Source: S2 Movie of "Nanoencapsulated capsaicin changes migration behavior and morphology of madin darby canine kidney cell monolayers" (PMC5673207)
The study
The authors treat confluent monolayers of MDCK-C7 dog kidney epithelial cells with capsaicin, free or packed in chitosan-coated nanocapsules (NC, about 200 nm), or with unloaded nanocapsules, and study cell migration, layer morphology, calcium, actin and tight junctions.

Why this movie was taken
It is the calcium test. Cells were loaded with Fluo-4, a dye that fluoresces when it binds calcium (shown in grey, brighter with more calcium), and imaged by structured illumination fluorescence microscopy at 0.88 Hz (about 1.1 s per frame). Five image panels: top, negative control (buffer only), free capsaicin, positive control (ionomycin, which carries calcium across membranes); bottom, unloaded NC, loaded NC. Bottom right is a graph of mean fluorescence over time, colour-keyed to the labels (negative control black, capsaicin purple, ionomycin dashed, unloaded NC green, loaded NC red). The printed clock runs from -4.52 to 23.73 s; time 0 is presumably the addition. Capsaicin 125 µM (label). Scale bar 200 µm. The bright spots are not identified.

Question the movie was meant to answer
Does calcium signal change after each addition, and if so, when and for how long?

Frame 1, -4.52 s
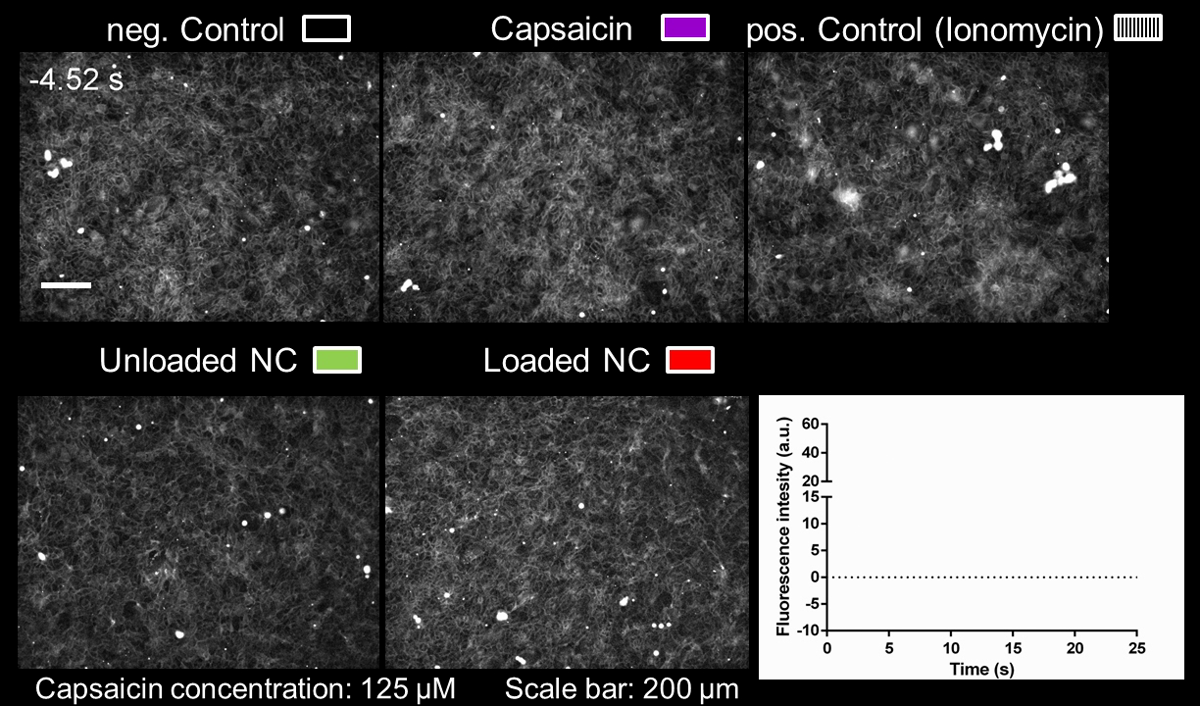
The MDCK-C7 cells form continuous kidney epithelial sheets and are at their pre-stimulus baseline: Fluo-4 is dim across all five layers, showing a fine mesh of packed cells with no gaps. The mesh probably follows cell borders, though Fluo-4 does not label membrane specifically.

In epithelia generally, membrane and ER pumps hold cytosolic calcium near 100 nM, about ten-thousandfold below the level outside, so opening a channel or emptying the ER can raise it within seconds. Such a rise can drive actomyosin contraction and loosen tight junctions, which is why calcium is tested here. Capsaicin classically opens TRPV1, a calcium-permeable channel of sensory neurons; whether it acts that way in these cells cannot be told from the movie. Unloaded capsules test whether the chitosan-coated carrier itself disturbs the cells, and loaded ones whether encapsulation changes the drug's effect. Ionomycin bypasses receptors, so it should show that the dye can report a rise.

Baseline is not uniform. The ionomycin layer already has hazy bright patches, perhaps cells with higher calcium or lying out of focus, and every layer carries saturated spots, possibly rounded, dying cells or dye aggregates. Responses must therefore be judged against each layer's own start; the graph is still empty.

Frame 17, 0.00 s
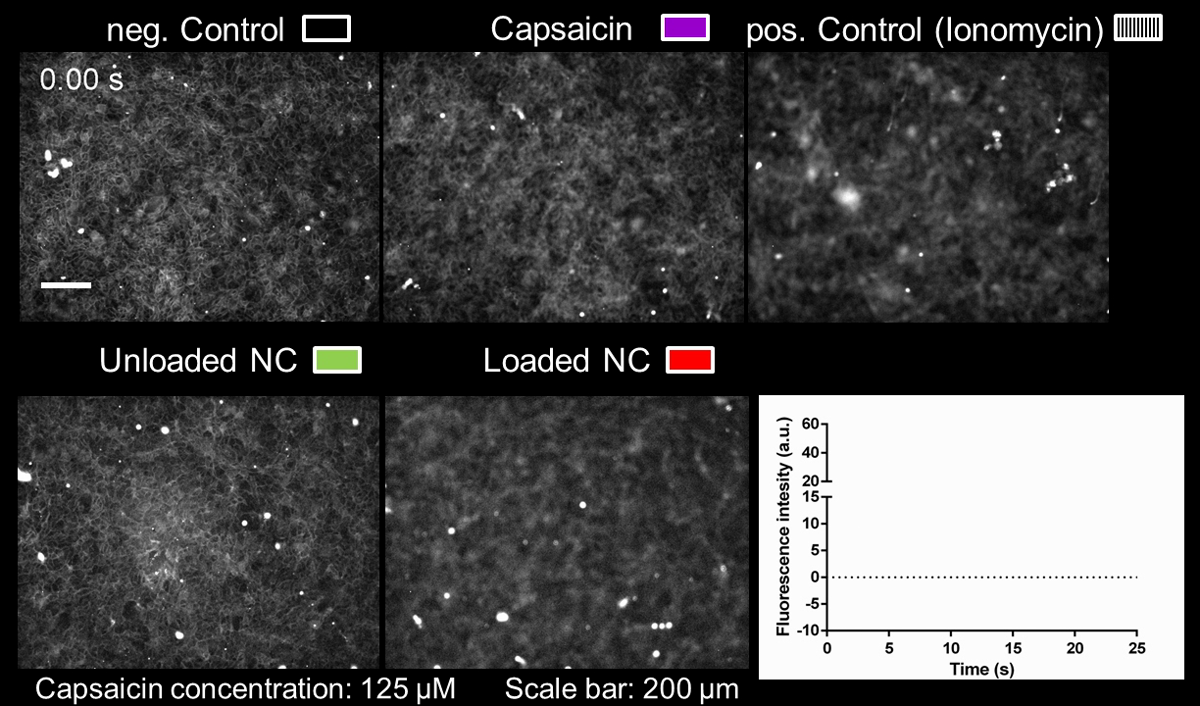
The layers hold their resting calcium until the last second or so, and then the additions reach some of them. By 0.00 s the ionomycin and loaded-capsule layers have lost their cell mesh to defocus, and the capsaicin layer has softened and dimmed by about 12%; none of this can be read as a calcium fall, and refocusing alone could later imitate a rise. Spots rearrange over unloaded capsules, streak over capsaicin and break up over ionomycin, but stay in place over loaded capsules and buffer, so liquid probably arrives at slightly different moments. That mobility suggests many spots are loose cells or debris, not responding monolayer cells.

The unloaded-capsule layer brightens all over by about a quarter within a second. A smooth glow some 400 µm across stands out near a small irregular, dark-slit area already present at baseline. Even the darkest places gain light, and no single cells stand out, so this is probably light added by the suspension or by out-of-focus material; a mechanical calcium response to the added liquid is possible but less likely. In the ionomycin layer, one hazy patch faded before the addition, so baseline was not wholly steady there.

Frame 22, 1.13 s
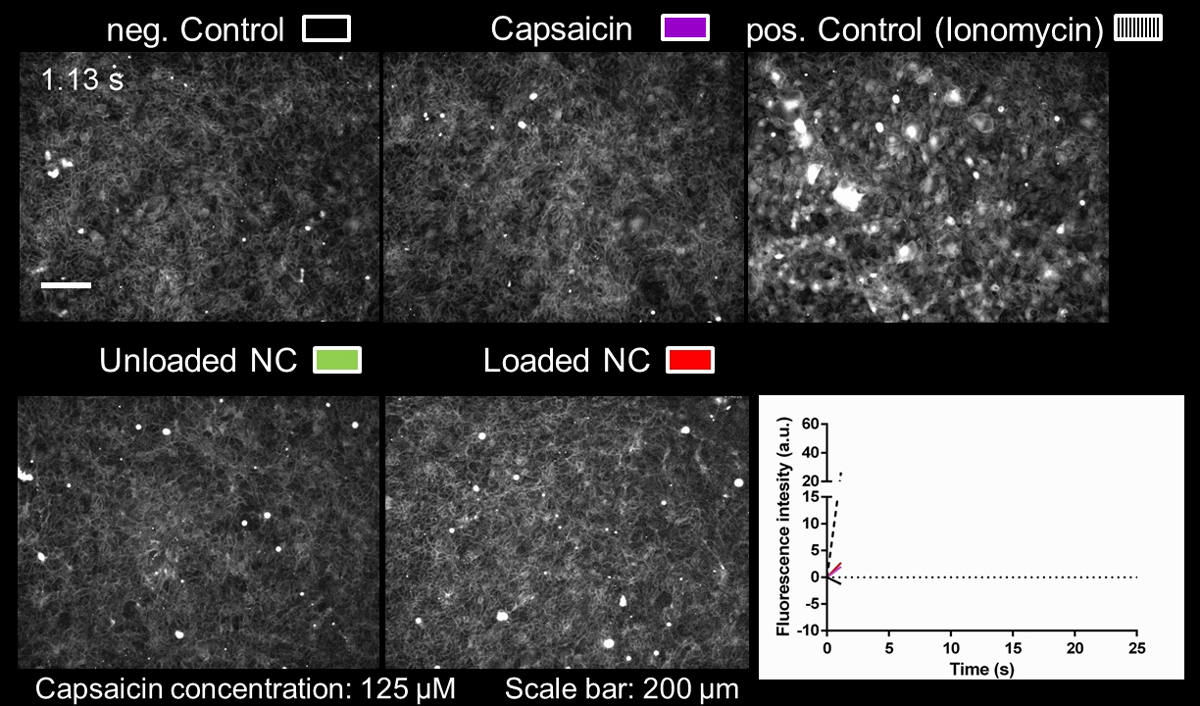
Ionomycin is flooding its layer with calcium: within 1.13 s Fluo-4 brightens across the sheet and its mean rises to about 26 units. Refocusing accounts for roughly 9 of those, leaving about 18 above the pre-stimulus level. The ionophore needs no receptor, and in other cells it also empties the ER. The response is uneven. Scattered whole cells and small groups saturate while neighbours stay dim, and the brightest group sits where a hazy patch glowed at baseline, so dye loading or resting calcium probably differs between cells.

Free capsaicin's small rise of about 2 units is only the layer coming back into focus; it stays slightly below its pre-stimulus brightness, and no cells respond. The loaded-capsule layer also refocuses and sits about 12 units above its pre-stimulus level, but its darkest places brighten too and no cells stand out. This resembles the lift under unloaded capsules, so most of it is probably added background, not yet a calcium response.

Under unloaded capsules the smooth glow has lost part of its brightness but persists. Over buffer, clusters streak and shift only now, about a second after the first layers, so time 0 is not exact for every layer.

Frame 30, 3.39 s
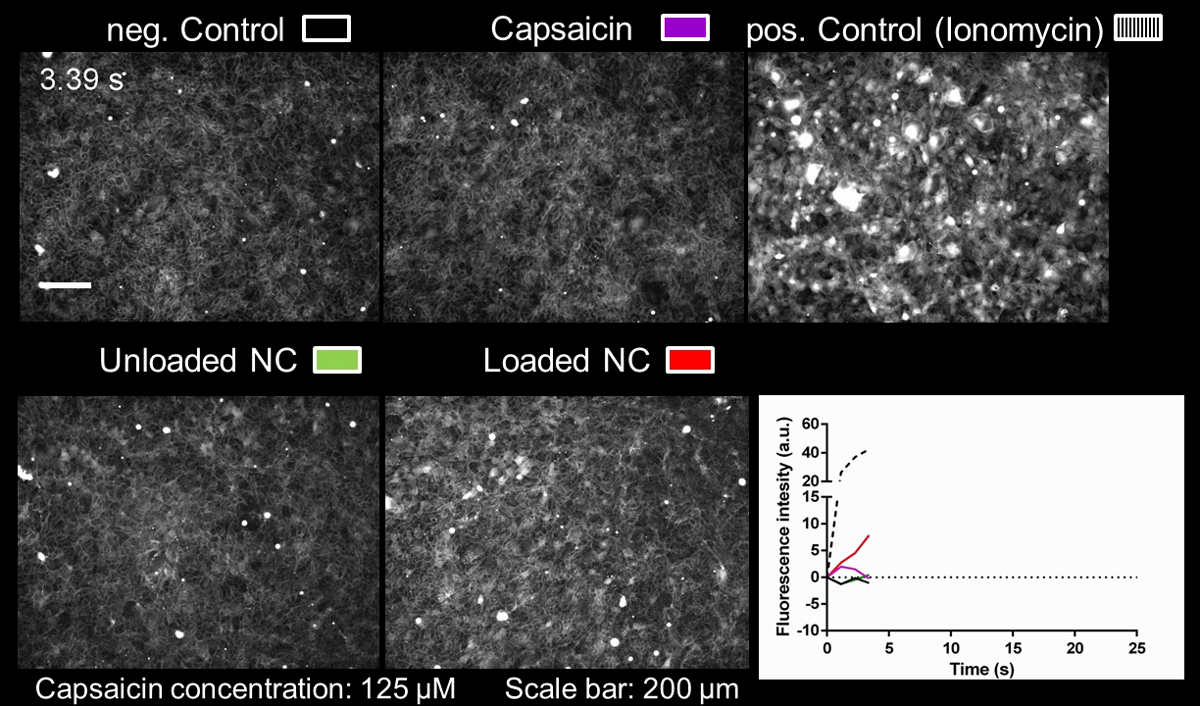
The cells under loaded capsules now show a calcium response: the mean climbs from about 2.7 to nearly 8 units, and the rise is steepening. A loose group of separate cells lights up on one side of the sheet, first by 2.26 s and more strongly by 3.39 s, while the far side stays dimmer. Focus stays steady, so refocusing cannot explain it. Individual cells are probably crossing a threshold at different times, perhaps where capsules arrive first, with calcium entry or ER release amplifying the signal.

The empty carrier has just begun to act too. Its mean is still near zero, but by 3.39 s small groups of whole cells brighten near the upper edge of the unloaded-capsule layer, with sharp outlines unlike the smooth glow that remains nearby. The carrier alone can therefore start a response, about a second later than the loaded one.

Free capsaicin's mean has returned to about zero, within the wobble of buffer; a broad, smooth bright patch crosses part of the layer at 2.26 s and moves off, more like out-of-focus material than responding cells.

Ionomycin keeps raising calcium, but more slowly (about 26 to 42 units). Formerly dim cells are filling in; only about 2% of the layer is clipped.

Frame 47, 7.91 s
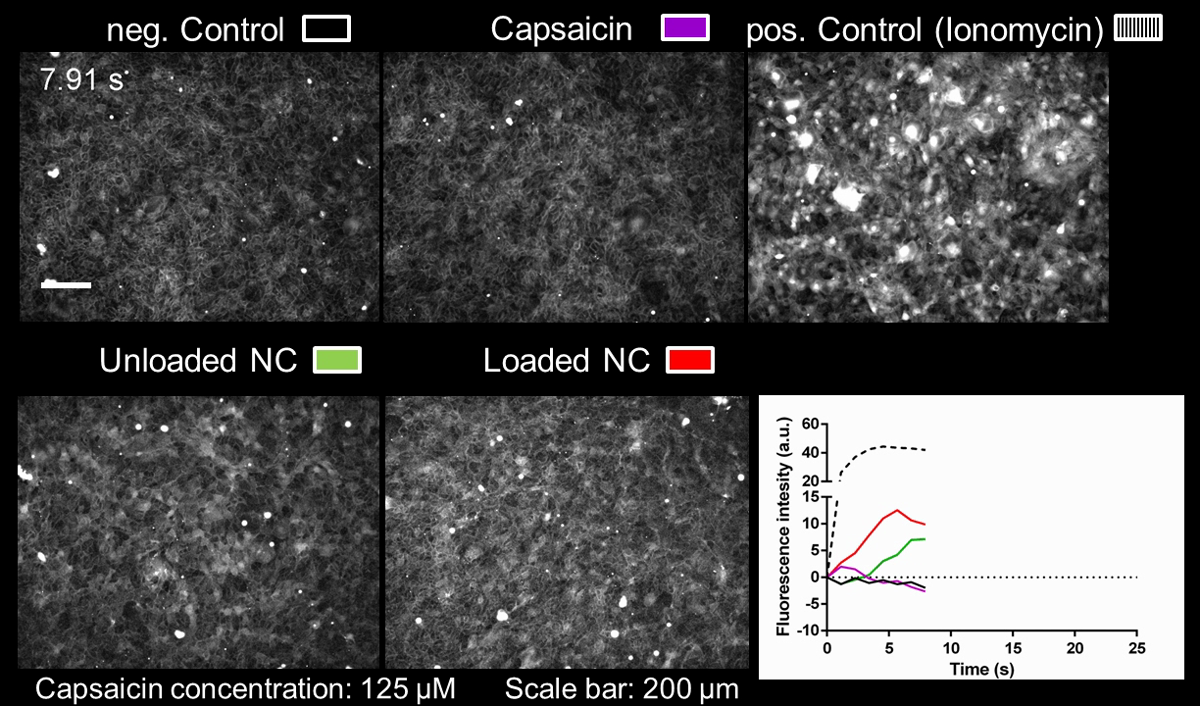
The empty carrier is raising calcium widely: the unloaded-capsule layer climbs to about 7 units and levels off by 7.91 s. Whole cells brighten first near the upper edge and about 2 s later toward the opposite side, several hundred µm/s, well above the 10-30 µm/s reported as the upper range of intercellular calcium waves [PMC12153901]. Arrival of the liquid, or ATP carried in it, probably sets this order. Similar capsules carry a strong positive charge [PMC4429556], so they may perturb the membrane or trigger ATP release, which can amplify calcium signals in renal epithelia through purinergic receptors; neither is shown here.

Loaded capsules act earlier, peaking near 12.5 units at 5.65 s, then falling to about 10. The first responding cells dim while the far side brightens, so the response has spread as pumps probably begin clearing calcium. Measured from 1.13 s, before cells lit up, both layers gain a similar amount (about 10 and 8 units so far), so the cargo goes with speed more clearly than with size.

Ionomycin's mean stays near 42-44 units, but two hazy patches drifting in from the edge help hold it up: cells outside their paths have been dimming since about 4.5 s, as if removal already exceeds entry. Free capsaicin stays with buffer, slightly below zero.

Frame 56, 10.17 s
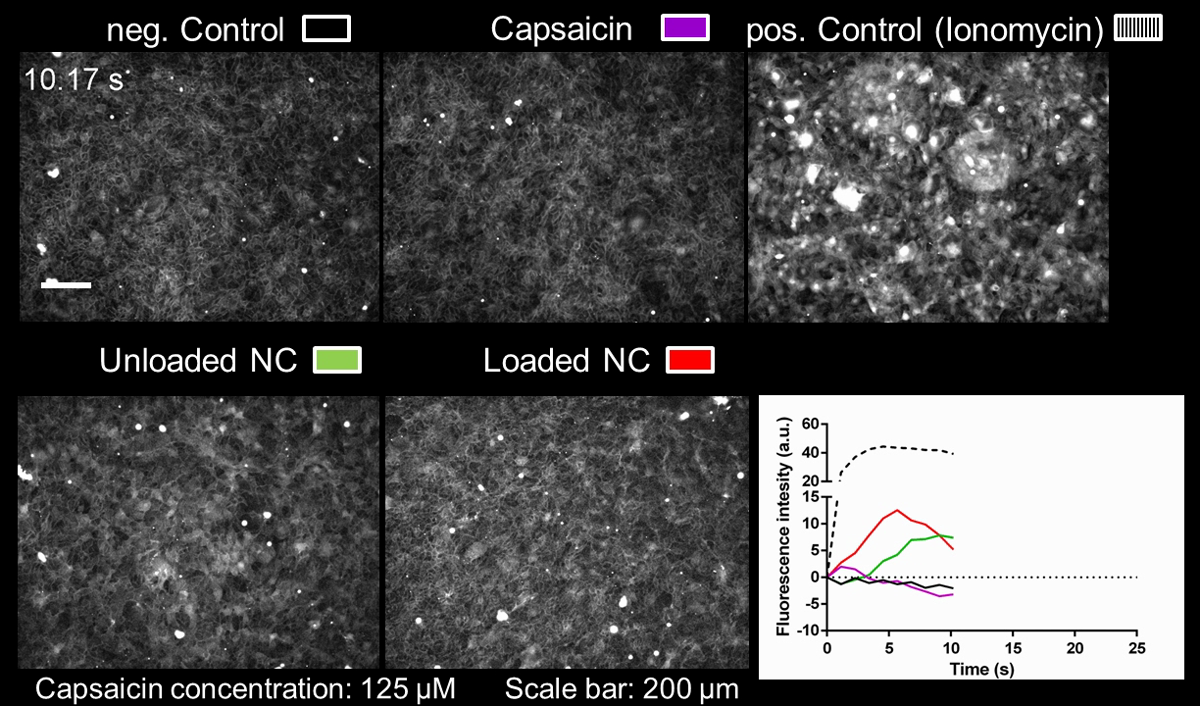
The cells under loaded capsules are now clearing calcium faster: their mean falls from about 10 to 5 units in 2.3 s, and bright cell bodies dim across the sheet, leaving the mesh more visible. Buffer barely changes, so bleaching cannot explain the drop. SERCA and plasma-membrane pumps are probably outpacing a source that is closing or running down, making this a transient rather than ionomycin-like flooding.

Unloaded capsules hold their layer near a 7.8-unit peak, overtaking the loaded layer from about 9 s. Cells near its upper edge, which responded first, dim while central ones stay bright, so the plateau sums cells responding at different times. The smooth glow present since the addition adds to this central brightness. The cargo therefore goes with an earlier and already shorter response; its size above the pre-response level is similar to the carrier's.

Ionomycin slips to about 39, while cells outside the drifting haze fall rather more. The brighter hazy patch travels at about 115 µm/s, much faster than typical epithelial calcium waves, supporting drifting material. Free capsaicin stays near −3, close to buffer, with no calcium response.

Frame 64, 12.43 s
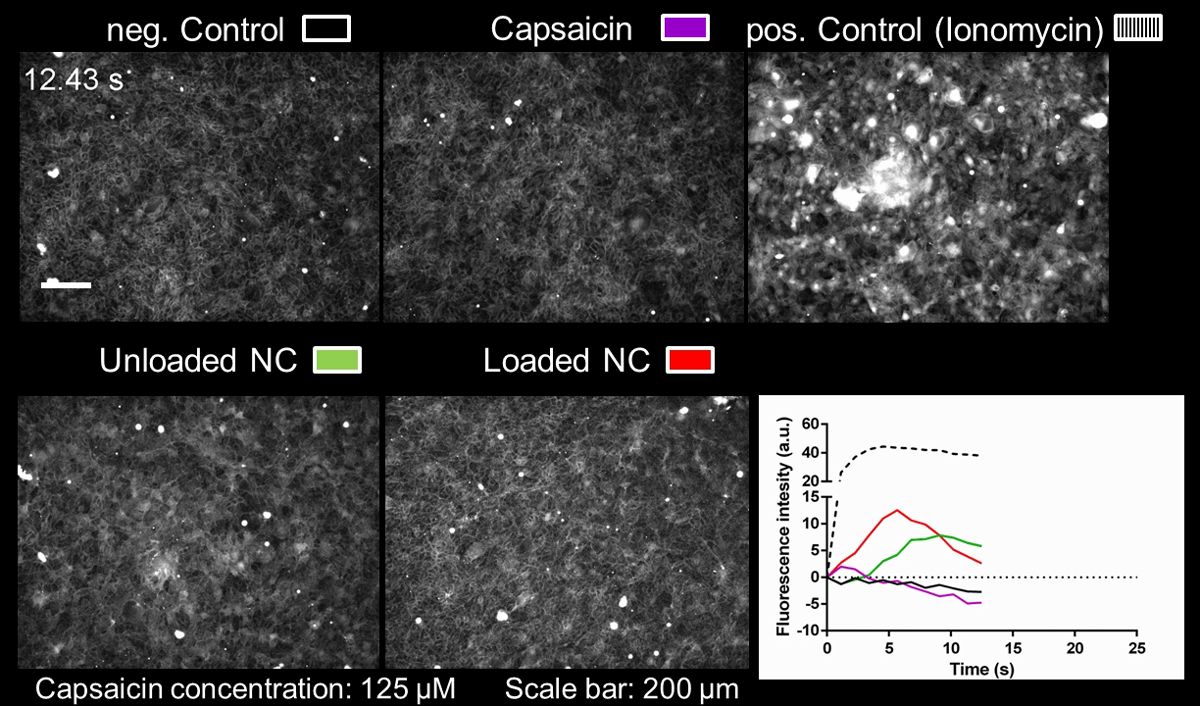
The cells under both capsule types are now clearing calcium. Under loaded capsules, mean Fluo-4 falls from about 5 to 2.5 units, roughly half the previous rate, as expected if pumping weakens when calcium nears rest. Cell bodies fade into the mesh. The layer stays about 5 units above the falling buffer trace, but the background light gained with the capsules makes that gap a poor measure of unfinished recovery.

The unloaded-capsule plateau gives way to a slow fall, from about 7.5 to 6 units, with the central cells still the brightest. The group beside the dark-slit area reaches its peak only now, some 3 s after the layer mean, so it is among the last to respond. The carrier therefore also triggers a transient, later and slower than the loaded one but of similar size, and staggered single-cell responses probably make its decline gradual.

Ionomycin's mean is near 38 units, with a slow decline in cells away from the haze: the ionophore probably keeps calcium leaking in while pumps gain slightly. The hazy patch glides over cells that stay put, while another bright object enters from the same side, strengthening the case for drifting material.

Free capsaicin slips to about −5, some 2 units below buffer; bleaching or focus drift could explain that, and no cells visibly respond.

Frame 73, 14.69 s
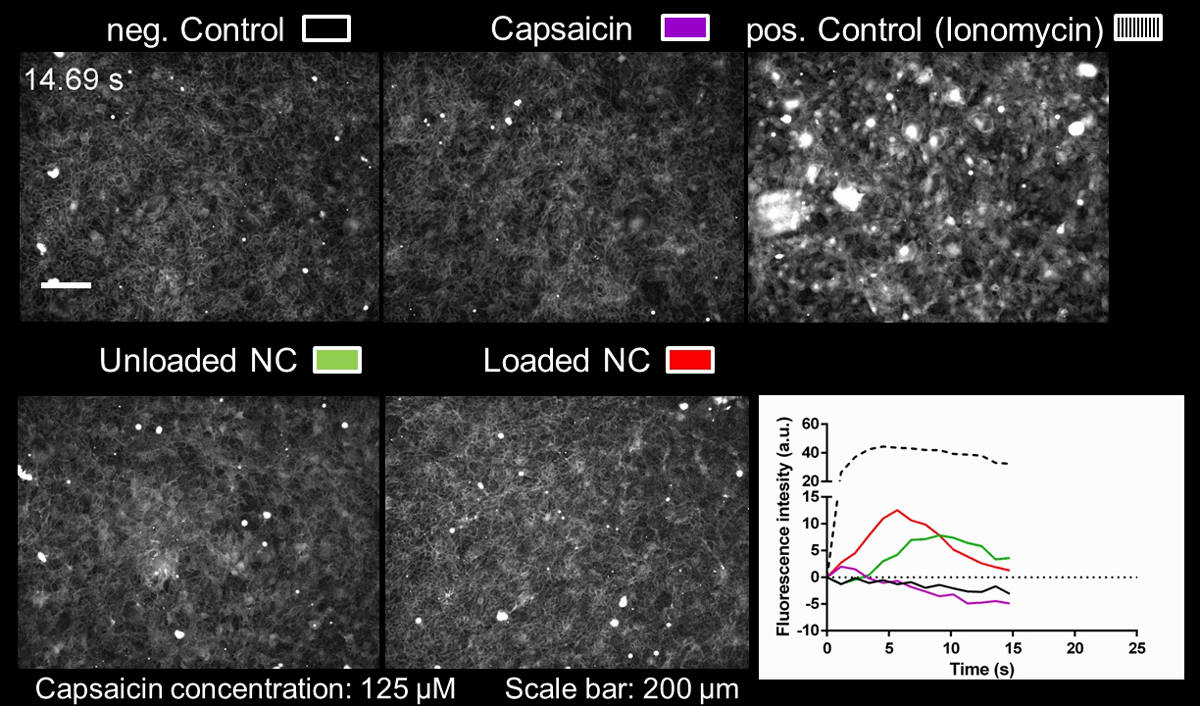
The cells under loaded capsules are close to finishing their calcium transient: mean Fluo-4 eases from about 2.5 to 1.3 units, the slowest fall since the peak, and few bright cell bodies remain above the mesh. Most cells have probably pumped calcium nearly back to rest, since much of the remaining 4-unit gap above buffer can be background light that arrived with the capsules.

The unloaded-capsule layer drops from about 6 to 3.5 units by 13.56 s, then holds. Its outer cells dim while a central group stays bright, especially beside the dark-slit area, consistent with staggered recovery. Focus does not change measurably across the step.

Ionomycin falls from about 38 to 33 by 13.56 s, then flattens, while many cells stay bright. The fall is real in the cells: it is nearly as large in parts of the sheet the drifting haze never crosses, and at 13.56 s the haze is still in view and brighter than before. Pumps are probably starting to clear calcium despite the ionophore, though bleaching or dye leakage could contribute. The patch itself passes over a bright cell, which reappears unchanged behind it.

Free capsaicin stays flat near −5, with no cells responding.

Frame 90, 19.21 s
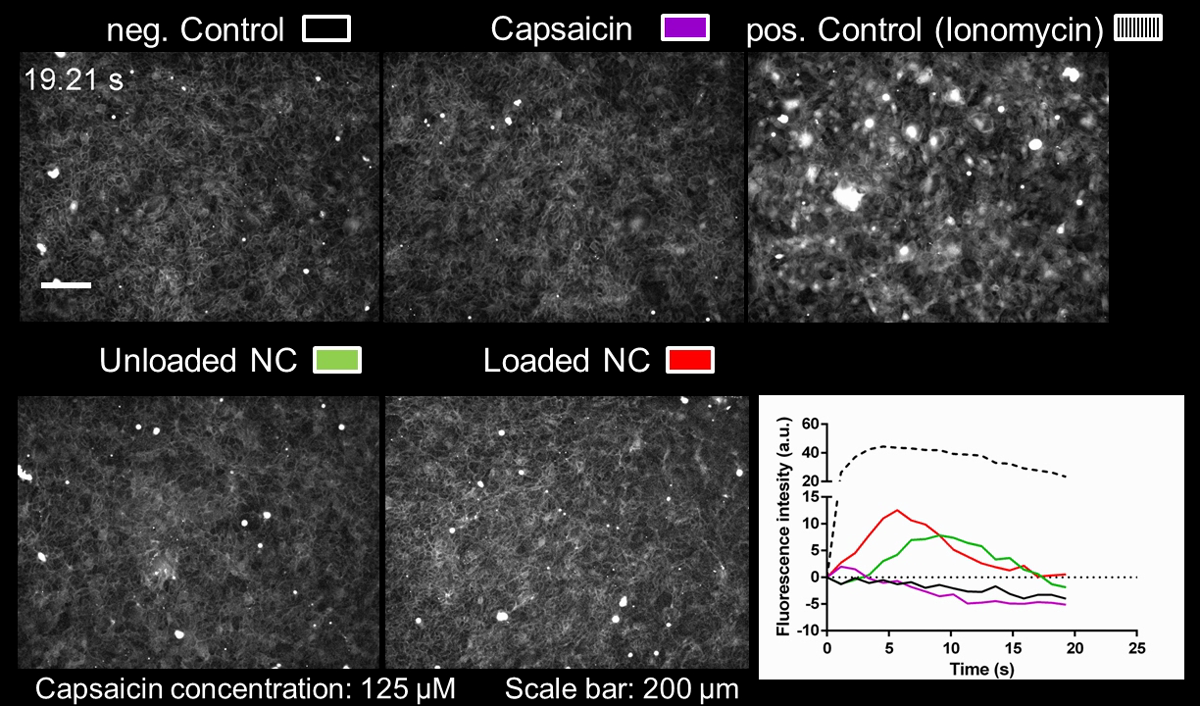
The cells under both capsule types have now nearly finished their calcium transients. Under unloaded capsules, clearance is steady: mean Fluo-4 falls from about 3.5 to −1.9 units, crossing its starting level near 17-18 s and ending only about 2 above buffer. The central group shrinks and dims. Its cells beside the dark-slit area stay clearly above baseline, so these late responders are probably still pumping calcium out, while the rest of the central brightness is by now a smooth glow where one stood at the addition, and may not be calcium.

Under loaded capsules, the mean flattens near 0.5 from 17 s, leaving the mesh with few bright cells. That is still about 4.5 above buffer, but the darkest parts of the layer are raised as well, so added background explains the gap better than residual calcium does.

Ionomycin's signal falls from about 33 to 23. The drifting haze is gone by 15.82 s, yet about two thirds of the sheet dims further by 19.21 s, so the cells themselves are losing signal. Pumps and a drained ER could lower calcium despite the ionophore, though bleaching or dye leakage may contribute.

Free capsaicin stays near −5, without responding cells.

